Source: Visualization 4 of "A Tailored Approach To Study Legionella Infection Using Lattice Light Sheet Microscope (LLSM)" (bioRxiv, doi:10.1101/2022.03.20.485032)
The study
The authors build a lattice light sheet microscope and a workflow to film living RAW264.7 mouse macrophage-like cells, uninfected or infected with Legionella pneumophila, embedded in a collagen matrix, and to measure cell shape and migration in 3D.

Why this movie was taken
It is the representative 3D animation of one infected macrophage; Visualization 3 is the uninfected counterpart. Macrophage and bacteria both express cytosolic mCherry, brighter in the bacteria, and were filmed in one red channel. Infected cells were imaged about 3 to 8 h after infection. The images are computer renderings of surfaces extracted from the data, not raw fluorescence. Six panels show the same cell from left, right, top, front, back and bottom, each as a see-through outline (left) and a solid pink surface (right). The colours are not defined in the text; the green objects inside are probably the bacteria. There are 50 time points over about 26 min, roughly 30 s apart (Frame 0 to 49). No scale bar.

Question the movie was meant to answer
How do the shape, surface and position of an infected macrophage, and the objects inside it, behave over time?

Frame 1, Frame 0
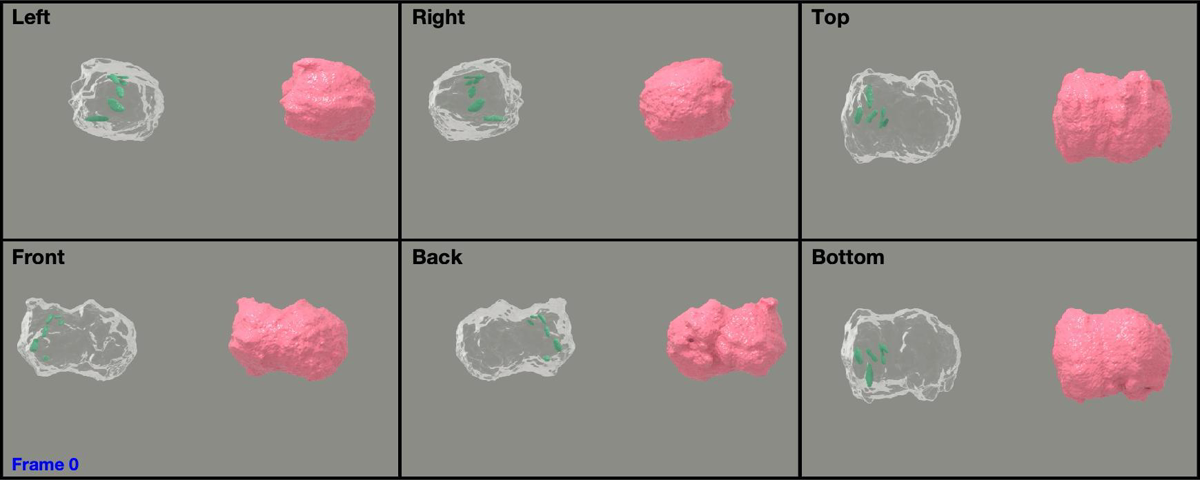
A RAW264.7 macrophage sits in collagen with what are probably Legionella pneumophila inside it. A macrophage normally shapes itself and crawls by pushing out its membrane with actin polymerisation while the myosin-tensed cortex pulls back, and it delivers engulfed bacteria to lysosomes. Other work shows that Legionella escapes this route: its Dot/Icm secretion system injects effectors that divert ER-derived vesicles to its vacuole, where it can replicate within hours. Some effectors also act on host actin and small GTPases, so infection could alter the cell's shape and migration, which this movie can follow in 3D.

At the start the macrophage is compact and has no long protrusion or obvious leading edge, so its direction of travel, if any, cannot be told yet. Its cortex is knobbly, with blunt bumps or ruffles, and a shallow waist divides it into two lobes. That waist could reflect uneven cortical contraction, squeezing by collagen or a nucleus-filled lobe; one frame cannot decide, and surface extraction may miss thin filopodia. About five short rods, bacterium-like in shape, lie separately within one lobe, some near its edge. Their spacing suggests several individual bacteria rather than one packed replication vacuole, although the vacuole membrane is unlabelled.

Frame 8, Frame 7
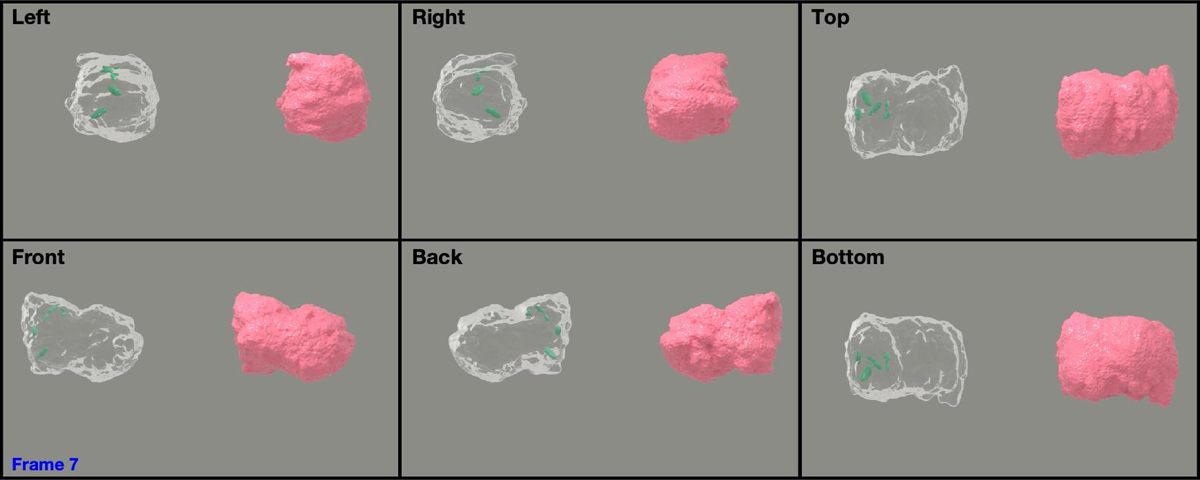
The macrophage is reshaping its cortex without clearly migrating. The lobe holding the rods starts to rise within about a minute and keeps growing taller and more square-ended up to Frame 7, while the other lobe sits lower and more rounded. Smaller folds change faster: an overhanging flap appears and sinks back, and a corner juts from the opposite lobe by Frame 7. Such turnover would fit local actin-driven ruffling countered by myosin tension, though neither is labelled and blebbing is possible. Because the bulges do not build in one direction, the cell body hardly advances.

The waist persists as a groove along the upper surface, so it is not a passing ruffle. Collagen confinement, sustained cortical contraction or a cleavage furrow remain possible; steady narrowing would favour the last.

The probable bacteria stay in their original lobe, rise slightly as it rises, and tilt relative to one another, most clearly the lowest rod. Host cytoplasmic deformation probably carries and turns them, though vacuole movement is possible; nothing here shows replication.

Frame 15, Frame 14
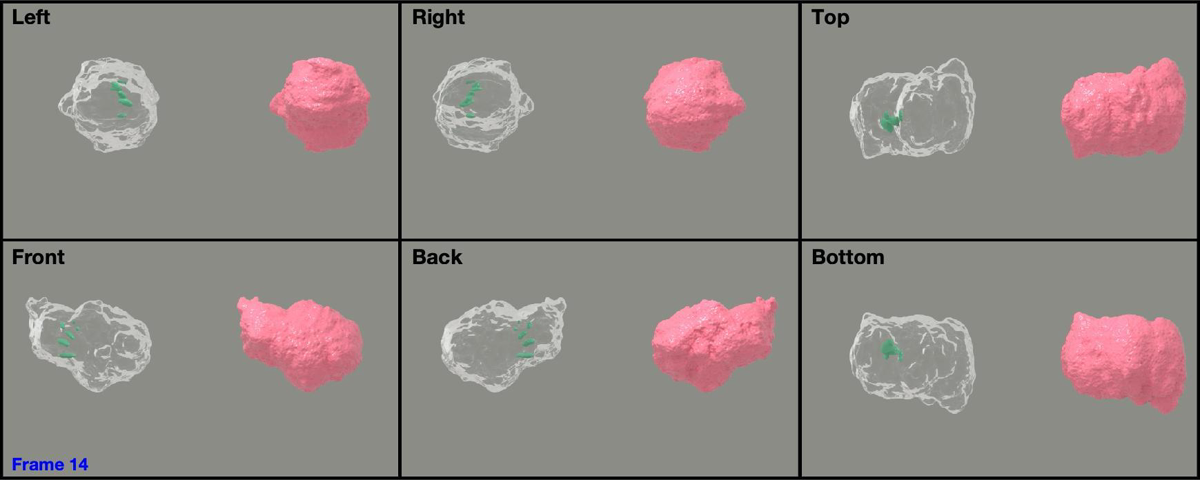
The macrophage is shifting volume out of the rod-bearing lobe and into the opposite one. The rod-bearing lobe loses its square end: its lower corner pulls in while its upper corner narrows into a short horn. The opposite lobe swells and bulges downward, and its outer edge advances slightly. Local myosin contraction pushing cytoplasm toward a softer cortex would explain this pairing. The horn could be a retracting, collagen-anchored tail or a new protrusion; the small advance fits early polarisation but does not establish migration.

The probable bacteria set off inward together after Frame 10 and are still moving at Frame 14, by when they have covered about a sixth of the cell's length from the lobe's outer edge toward the waist. They now form a loose stack, bunched from above but still separate from the side, so they have not merged. They move together while the horn's tip hardly shifts, so they are not simply dragged by the cell's edge; cytoplasmic flow out of the lobe could carry them, though dynein-driven vacuole transport is possible.

The upper groove nearly flattens around Frame 9 and then re-forms closer to the rod-bearing lobe, making a steadily narrowing cleavage furrow unlikely.

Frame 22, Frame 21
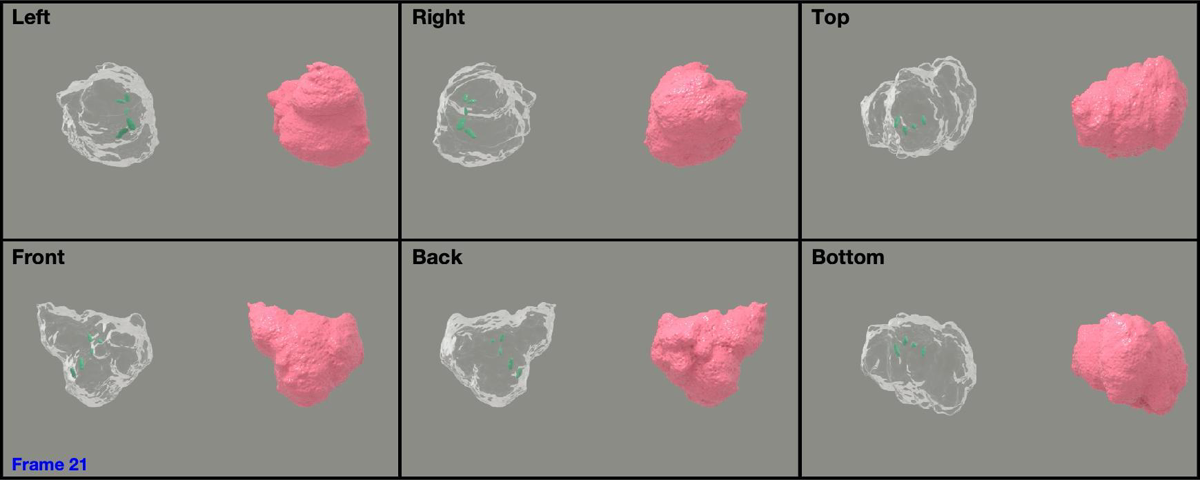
The macrophage is redirecting its growth, drawing in the rod-bearing end while its underside extends into a broad, blunt protrusion. That protrusion deepens over about 3.5 minutes, mostly between Frames 15 and 19, turning the two-lobed body into a three-cornered one. Such sustained growth fits a broad pseudopod, driven by actin or by contraction-generated pressure, better than a single bleb, which usually expands and retracts within a minute or two.

The horn persists but its tip is gradually drawn inward, favouring a retracting, perhaps collagen-anchored tail over a new protrusion. The opposite lobe's outer edge stalls and its upper corner rises, so the early polarisation I suggested along the long axis has not continued.

The probable bacteria leave the retracting lobe for the central body, spreading from a bunch into a loose chain, the lowest ones descending toward the new protrusion. Unequal displacement argues against one rigid shared vacuole; cytoplasmic flow or separate vacuole transport could explain it. Their number does not clearly rise.

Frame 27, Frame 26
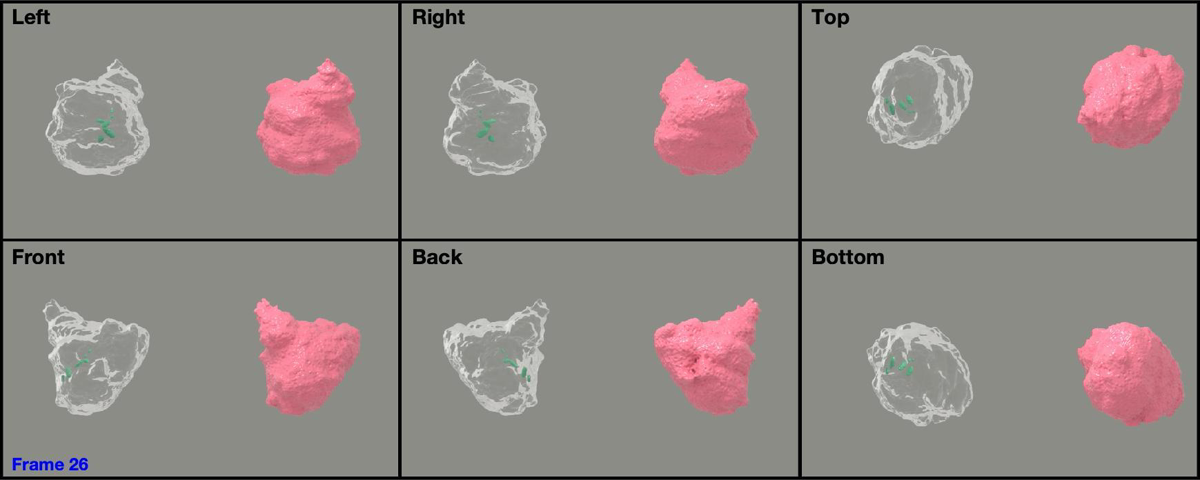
The macrophage is gathering its volume into the lower body and becoming rounder, with the horn left as a narrow remnant above it. Over about 2.5 minutes the blunt downward protrusion deepens slightly and widens into the main body, filling the notch beneath the horn. Its persistence supports a pseudopod-like redistribution of cytoplasm rather than a bleb. A small flap near the base, by contrast, juts out at Frame 24 and is gone by the next frame, so fast ruffling or blebbing continues on top of the slower change.

The horn thins into a point, but its tip stops sinking. That fits a tail draining while its tip is held, perhaps by collagen, though late re-extension is possible. The body also shifts toward its back side by about a tenth of its starting length, mostly between Frames 24 and 26. Its back and front edges move together, so this looks like true displacement rather than reshaping, though slight sample drift is possible; alone it does not establish migration.

The probable bacteria shift back with the body and draw into a loose cluster as the upper rods descend toward the lower ones, mainly between Frames 25 and 26. Flow from the draining lobe or motor-driven vacuole transport could do this; tighter spacing alone indicates neither fusion nor replication.

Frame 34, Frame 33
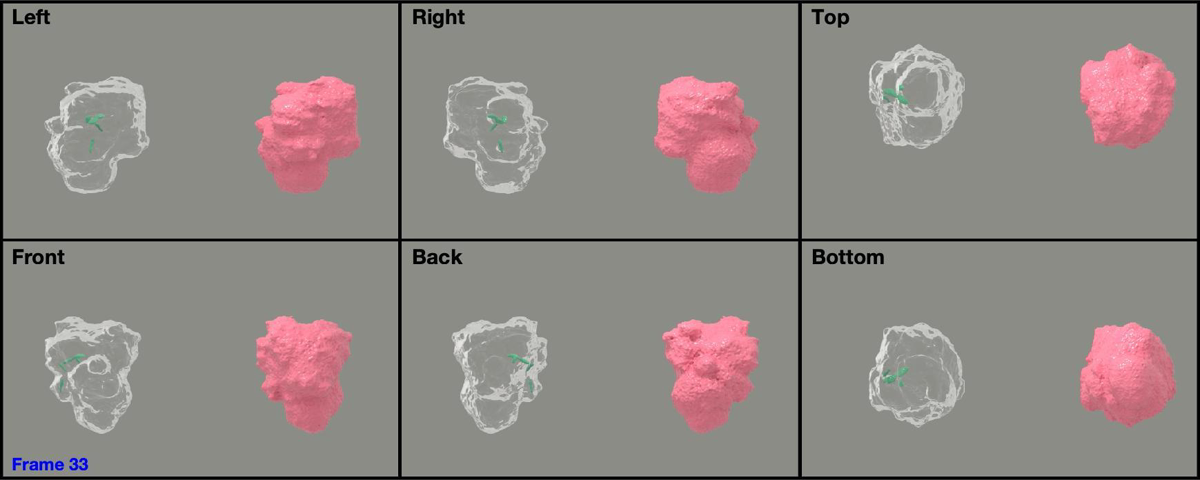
The macrophage lets go of its old tail and pushes out on the opposite side, while the rest of its rear edge stays almost where it was. The horn collapses from Frame 26 to a low corner by Frame 30, about two minutes, which supports a retracting tail whose hold gave way over late re-extension. Between Frames 28 and 30 a narrower, blunt lobe emerges from the underside and keeps lengthening to Frame 33, carrying the front forward by about a seventh of the cell's starting length. It is smooth, while the body behind it is deeply folded, fitting rear contraction that drives cytoplasm into a softer front and leaves surplus membrane wrinkled. Actin-driven pseudopod growth is also possible. The sharp shoulder above the lobe could mark a collagen pore or a contractile band. This is the clearest polarised advance so far, but the cell is extending its front more than moving bodily.

The probable bacteria do not enter the lobe: most stay clustered in the upper body, at nearly the same height, while one rod sits lower. Simple bulk flow therefore explains them less well; attachment to microtubules or organelles may hold them back. They look suddenly larger in every view at Frame 29, too fast for growth, so apparent size and number partly reflect the extraction threshold.

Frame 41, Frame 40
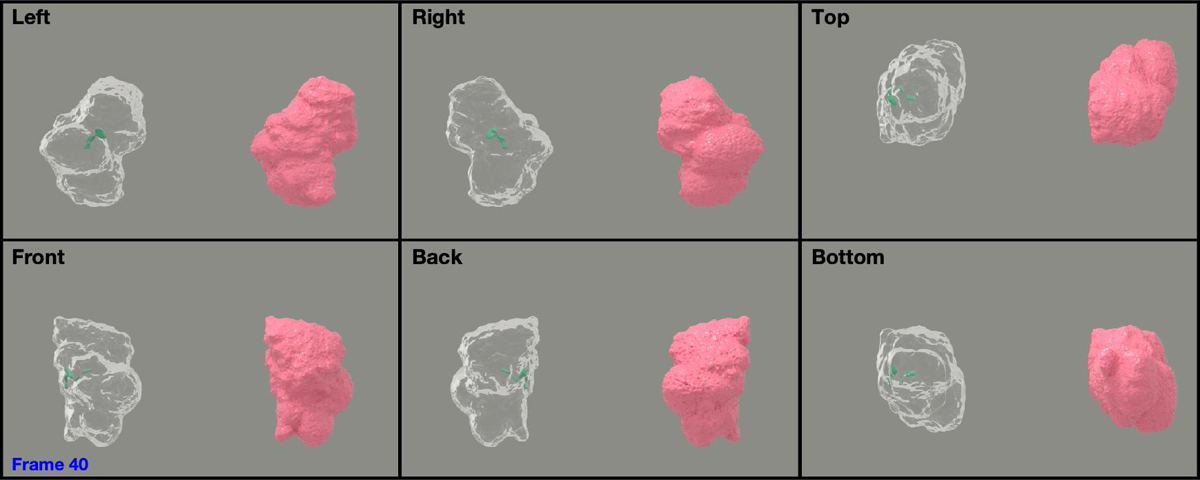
The macrophage is stretching into a three-tiered column, narrowing its rear while its middle and front enlarge. Over about 3.5 minutes the upper body loses one shoulder, a rounded bulge grows at mid-body on the side away from the rods, and the lower lobe lengthens and broadens. Rear contraction squeezing cytoplasm forward would link these changes, though actin-driven growth may contribute. The top still barely descends while the front keeps extending, so the column lengthens by about an eighth.

Beside the rods, a flap swells around Frames 34–35 and is gone by Frame 38, fitting a bleb or ruffle. At Frame 40 the leading lobe's tip abruptly forks into two small prongs, perhaps competing protrusions or a front splitting around a collagen fibre.

The upper probable bacteria sink toward the lower rod, forming a short chain that stops above the constriction. Their continued exclusion from the advancing lobe supports retention by cytoskeleton or organelles. The objects appear closer, but fusion or changed numbers cannot be inferred.

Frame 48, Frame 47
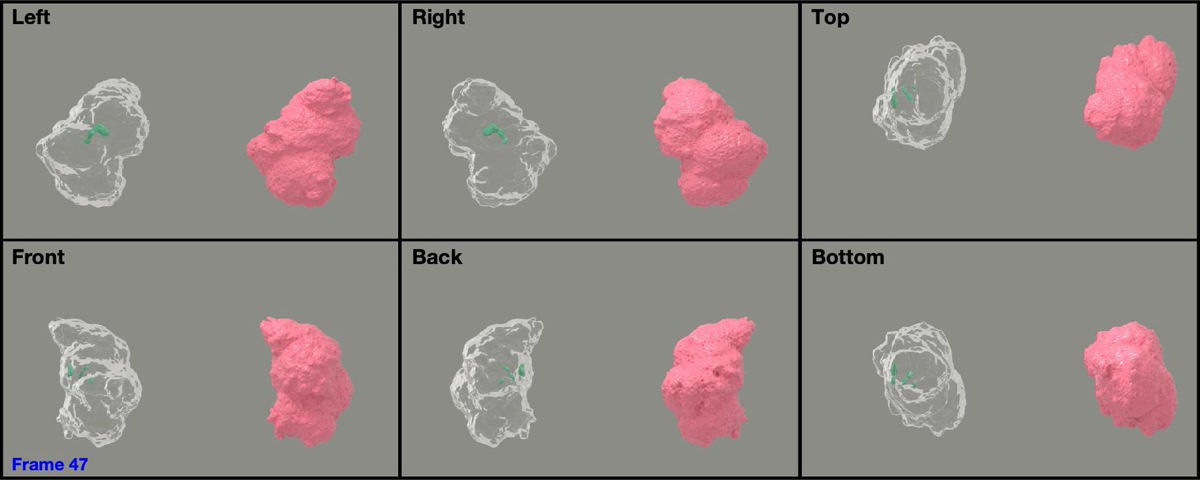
The macrophage has stopped advancing and is reworking its surface instead. Over about 3.5 minutes the leading lobe keeps nearly the same reach, and the prongs at its tip fade over about two minutes, merging into one blunt end by Frame 44. Such short-lived prongs fit a passing ruffle or bleb better than a front lastingly split around a fibre, though a split that was then withdrawn remains possible. Small bumps dot the lobe's base again at Frames 46–47, so protrusion continues there without net gain, perhaps because actin growth or pressure is balanced by cortical tension or collagen resistance.

At the rear, a thin spike on the upper corner around Frame 41 is gone by the next time point; it could be a filopodium or a retraction fibre. The corner itself then juts outward as the flank beneath draws in, leaving a beak-like overhang. Collagen anchorage or renewed protrusion could produce this.

The probable bacteria stay above the constriction and even draw back slightly after Frame 43, tilting into a loose arch that remains separated in depth. Their retention outlasts the lobe's growth, further supporting cytoskeletal or organelle tethering, without clear replication.

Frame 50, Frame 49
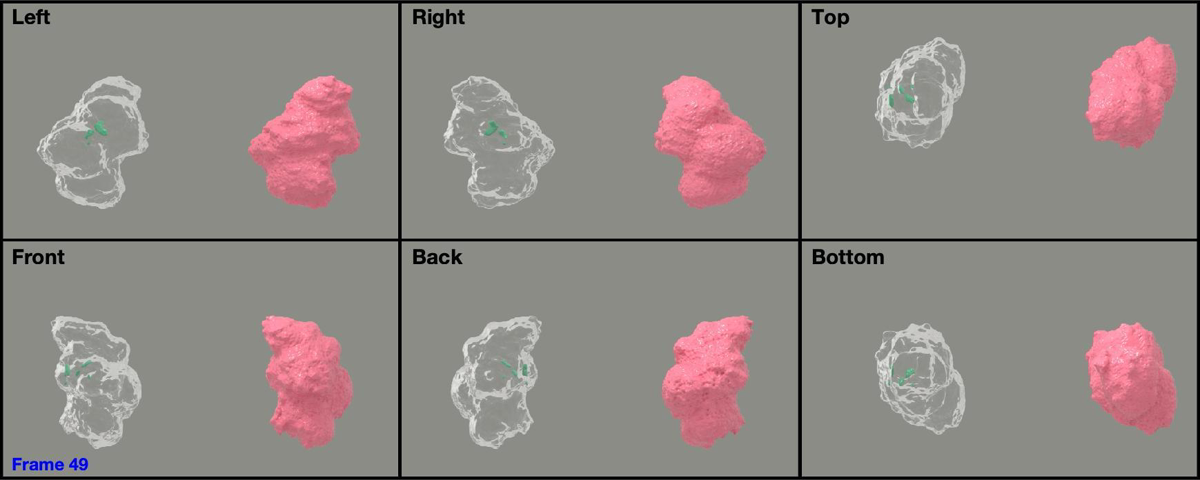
The macrophage holds its stalled, three-tiered shape over this last minute while its cortex keeps turning over. The small bumps at the base of the leading lobe mostly sink back by Frame 49 and the lobe gains no lasting reach, which fits brief ruffles or blebs that never become a sustained protrusion. The rear beak persists, and the notch beneath the upper body deepens slightly on the flank away from the rods, perhaps through local cortical contraction. Across the movie, the cell has remodelled along a new axis rather than lengthened much: its longest dimension grows by only about an eighth, while its centre ends roughly two-fifths of its starting length from where it began. Most of that shift comes from the front extending farther than the rear followed; one cell cannot show whether infection causes this.

The probable bacteria remain above the constriction, still consistent with tethering. Their arch now appears broken into separate pieces, but a speck in the upper body also appears only at Frame 48, so weak signal near the surface-extraction threshold could create or erase objects. The break is therefore not evidence of division, and 26 minutes is short for judging replication.

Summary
Macrophages change shape by actin-driven protrusion and myosin-driven cortical contraction. *Legionella* effectors can divert host vesicle traffic, and infection slows migration of RAW264.7 cells in other assays (PMC4568765); no host molecule is specifically labelled here. At 0 min the macrophage is compact and two-lobed, with about five probable bacteria in one lobe. By about 7 min (Frame 14) that lobe is narrowing to a horn while the bacteria move inward. From about 8 to 14 min (Frames 15–26) the macrophage extends its underside and drains the horn, fitting contraction that pushes cytoplasm toward a softer or actin-rich region. The horn collapses by about 16 min (Frame 30) as a smooth lobe emerges below. The cell becomes a three-tiered column by about 21 min (Frame 40), then stalls until 26 min while small bumps come and go. Its long axis has turned from nearly side-to-side to nearly up-and-down. The probable bacteria follow the early redistribution but stay out of the final lobe.

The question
The movie answers this partly. Shape and surface are clear: the macrophage reorganises from two lobes (Frames 0–14) through a horned, rounded body (Frame 26) to a column (Frames 40–49), with short-lived bumps or flaps over slower, minutes-long protrusions. Its centre ends about two-fifths of its starting length away, nearly all by Frame 41 and largely because the front extends more than the rear follows; without a scale bar I cannot give a speed. The probable bacteria move inward (Frames 10–20), descend (Frames 14–25), then remain above the leading lobe (Frames 30–49). Their identity, number and replication remain unsettled: they abruptly look larger at Frame 29, so thresholding may join, split, enlarge or hide objects. The uninfected cell in Visualization 3 carries several long protrusions and wanders about one cell diameter before turning back, whereas this cell stays compact and shifts about half a diameter. One cell of each kind cannot show an infection effect; that needs many cells.

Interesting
1. The macrophage turns its long axis by about 70° in front view, building a new protrusion across its original axis while draining one lobe. It passes through a nearly round shape at Frame 26, so it is remodelled rather than simply rotated. It may be repolarising, or following a path of least resistance in collagen. The turn is clear; its cause is not. Imaging collagen with actin and myosin reporters, with and without a ROCK inhibitor, would test this.

2. The probable bacteria stay out of the leading lobe for about 10 minutes, although they moved with the earlier retraction. In *Dictyostelium*, *Legionella* vacuoles move along microtubules (PMC3777869), so microtubules could also position them here; ER tethering or simple exclusion by the narrow neck are alternatives. Exclusion is fairly certain, tethering a guess. Microtubule and ER labels, nocodazole, and inert beads of similar size would separate these.

3. The leading lobe emerges smooth while the body behind is folded (Frames 28–33), suggesting pressure-driven expansion and surplus rear membrane. I am moderately sure of the contrast, less of the mechanism, since surface smoothing may contribute. Membrane and F-actin markers would show whether actin is initially absent, as in a bleb. A Dot/Icm mutant would test dependence on infection.

